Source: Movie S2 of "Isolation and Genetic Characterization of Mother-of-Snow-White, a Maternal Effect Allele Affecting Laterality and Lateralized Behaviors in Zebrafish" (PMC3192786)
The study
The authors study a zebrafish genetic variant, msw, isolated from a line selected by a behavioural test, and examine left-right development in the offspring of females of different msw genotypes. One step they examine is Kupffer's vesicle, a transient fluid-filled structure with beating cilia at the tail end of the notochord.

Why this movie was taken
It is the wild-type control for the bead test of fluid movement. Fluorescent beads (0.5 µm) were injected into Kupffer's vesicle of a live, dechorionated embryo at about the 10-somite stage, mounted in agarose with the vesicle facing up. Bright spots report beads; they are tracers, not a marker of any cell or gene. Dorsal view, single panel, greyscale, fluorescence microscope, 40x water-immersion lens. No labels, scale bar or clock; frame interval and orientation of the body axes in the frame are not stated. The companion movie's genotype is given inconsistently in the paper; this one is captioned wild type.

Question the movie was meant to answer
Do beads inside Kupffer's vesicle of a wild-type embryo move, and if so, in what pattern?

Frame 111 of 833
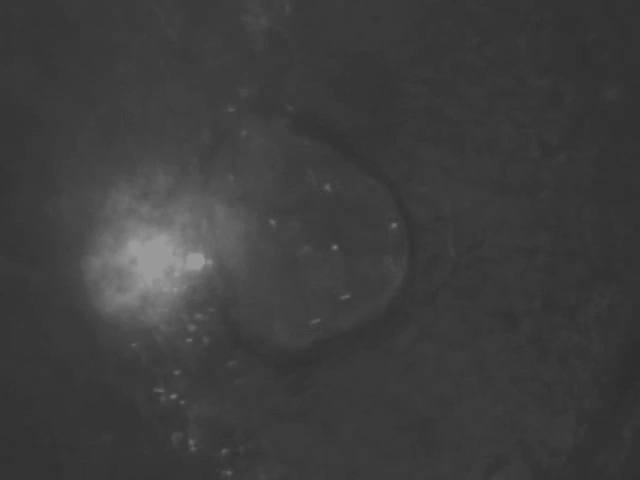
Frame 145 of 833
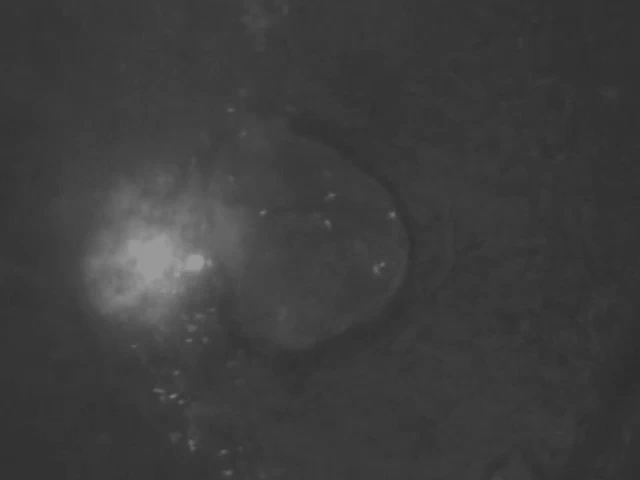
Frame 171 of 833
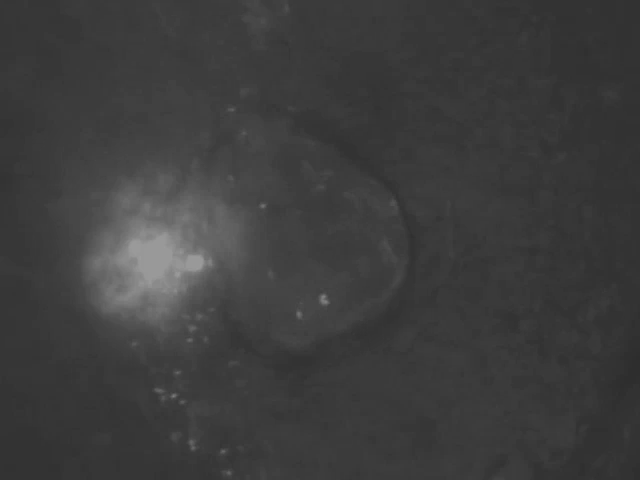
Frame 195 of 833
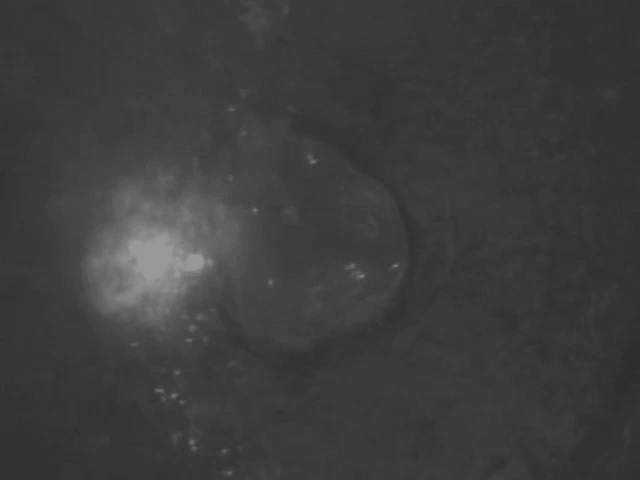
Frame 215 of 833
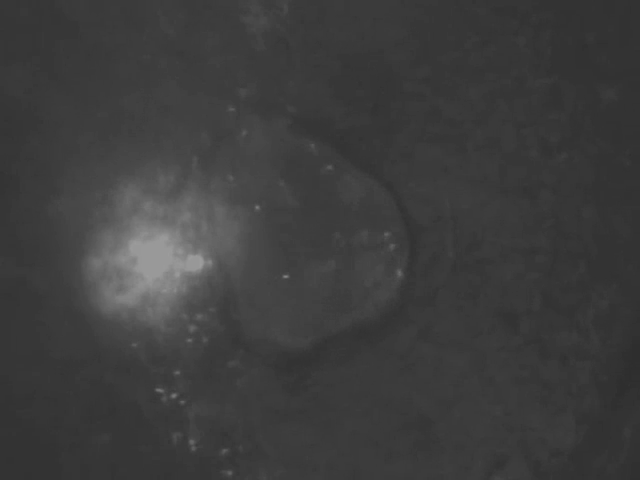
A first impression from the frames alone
A fixed point on the far wall may divide forward creep from backward slip. Seen: wall beads seem to sort by position. Those against the upper part of this patch creep forward with the vortex (96-171, 333-405, one at 833). One near the middle stalls with a very small backward shift (571-642). Those just below it slip backward (191-215, 785-833). Beads also drift outward onto this wall from the interior (547-577, 809-833). The notes treat these as separate drag, adhesion or eddy events. Inference: together they fit a stagnation point, where fluid reaches the lining and splits along it, perhaps set by a fold or by a boundary between cilia of different tilt. Such a point would change which local flow the lining cells experience. The case rests on few beads, the forward bead of 238-245 hardly moves, and diffusion or weak adhesion could mimic part of it.

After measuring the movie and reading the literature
A slow corner in a zebrafish embryo's whirlpool
In one zebrafish embryo, 10 of 10 sharp beads moved forward along the upper far wall of the fluid-filled vesicle while 3 of 3 just below it nearly stopped, but their slight backward drift was no larger than random jiggling can give, so a fixed dividing point is not shown.

Kupffer's vesicle turns its fluid with beating cilia, and injected beads show the vortex. The first reader proposed a fixed point on the far wall that splits beads: forward above, backward below.

What is not shown comes first. Backflow below the patch was not established: of 3 in-focus beads there, none drifted backward beyond two standard deviations of bead jitter over its whole in-focus pass. Depth could not be measured, and the one companion movie shows no vesicle outline, so repetition is untested.

What is seen is a sorting of speed by position. After correcting drift and tracing the wall, 10 of 10 in-focus beads near the upper wall moved forward, and 3 of 3 just below were near zero or slightly backward (rank correlation -0.87; a check, cutoffs chosen afterwards). Mean forward speed near the wall falls from 0.95 to 0.03 px/frame over about 60 px of wall, while beads 18-35 px inside keep moving at 0.88-1.38. The reader's individual events are there: forward creep, one stalled bead that later goes forward, and two backward slips of 11-12 px. In the windows picked, those slips are about two standard deviations from no flow. They are clearly unlike ordinary forward flow.

Evidence on the sign conflicts. Two beads went forward through the patch, but mainly after fading out of focus; two equally faint traces went backward, one faster than jitter allows, though close to the noise of the bright rim. One interior bead turned back quickly at frame 645 while blurring.

My reading is a nearly stagnant corner in a three-dimensional vortex. Paths run up-right to this wall and bend along it, and the next stretch of wall holds no in-focus beads. That the wall slopes there, that beads leave the focal plane, and any role for folds or cilium tilt are inferences. A true dividing point with weak backflow keeps about a one in five chance; adhesion cannot be excluded for the stalled bead.

The source paper reports only counterclockwise movement; its vesicle and precursor-cell figures contain no bead data. The nearest opened paper, PMC5544429, already calculates strongly variable flow near the lining and between embryos, and PMC4980428 models direction that depends on depth. What is left is one embryo's example of a position-sorted stall. Depth-resolved tracking of many beads at this patch, with labelled cilia and membranes, would decide whether it recirculates.

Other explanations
1. True dividing point with steady weak backflow below it (about 20%). For: position sorting (rho -0.87); 3 of 3 lower in-focus beads slightly negative; the two reversals. Against: 0 of 3 in-focus beads negative beyond 2 SD over the full pass; two faint beads go forward through the patch. The needed test, depth-resolved tracking of many beads here, cannot be run on this movie.
2. Direction set by depth (contributor, about 50%, overlaps the best explanation). For: both forward passages through the patch happen after focus is lost. Against: depth uncalibrated; faint traces also go backward, and spot tilt did not sort direction.
3. Diffusion in ordinary forward flow (under 5%): both lower beads differ from +0.37 px/frame by z about -4.5.
4. Weak adhesion or cilium contact (about 10%): long dwell near s 216, but beads keep jittering. Not separable here.
5. Drift (under 2%): too small and along x, whereas slips are mostly along y.

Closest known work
Nearest: PMC5544429 (opened at passages): flow calculated from measured cilia is uniform in the centre but varies strongly near the vesicle surface and between embryos; cites Supatto 2008 for chaotic local flow near cilia. Same: non-uniform near-wall flow. Left as new: an observed, position-sorted stall of beads at one wall stretch in one embryo.
PMC4980428 (opened at passages): 3D model; untilted equatorial cilia give opposite vortices above and below; chaotic layer between cilium tips and wall. Same: direction can depend on depth. Differs: idealised model, no bead stall in the passages read.
PMC10361723 (opened at passages): native particles tracked; flow roughly circular with local variations; angular velocity mapped in the outer half of the radius.
PMC6107537 (opened at passages): bead tracks; irregular vesicle shape proposed to contribute to loss of one-way flow in myo1d mutants.
Supatto 2008 could not be opened; known only through these citations.

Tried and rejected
My first draft said the forward passages met the reader's refutation criterion; a check shows both are mainly faint, out-of-focus segments, no better than the faint backward traces, so that claim is withdrawn. Tracks within 3 px of the drawn wall were discarded as rim residue. The faint backward kymograph band at s 250-300, frames 620-780, is close to rim residue with no clear bead behind it. A possible second hairpin at frames 761-791: the follower locked onto static haze. Spot tilt as a depth proxy: inconclusive. Movie S1 sector map: contaminated by fixed beads. Drift as cause: too small. The empty stretch s 260-300 may be a sloping wall rather than a flow feature.

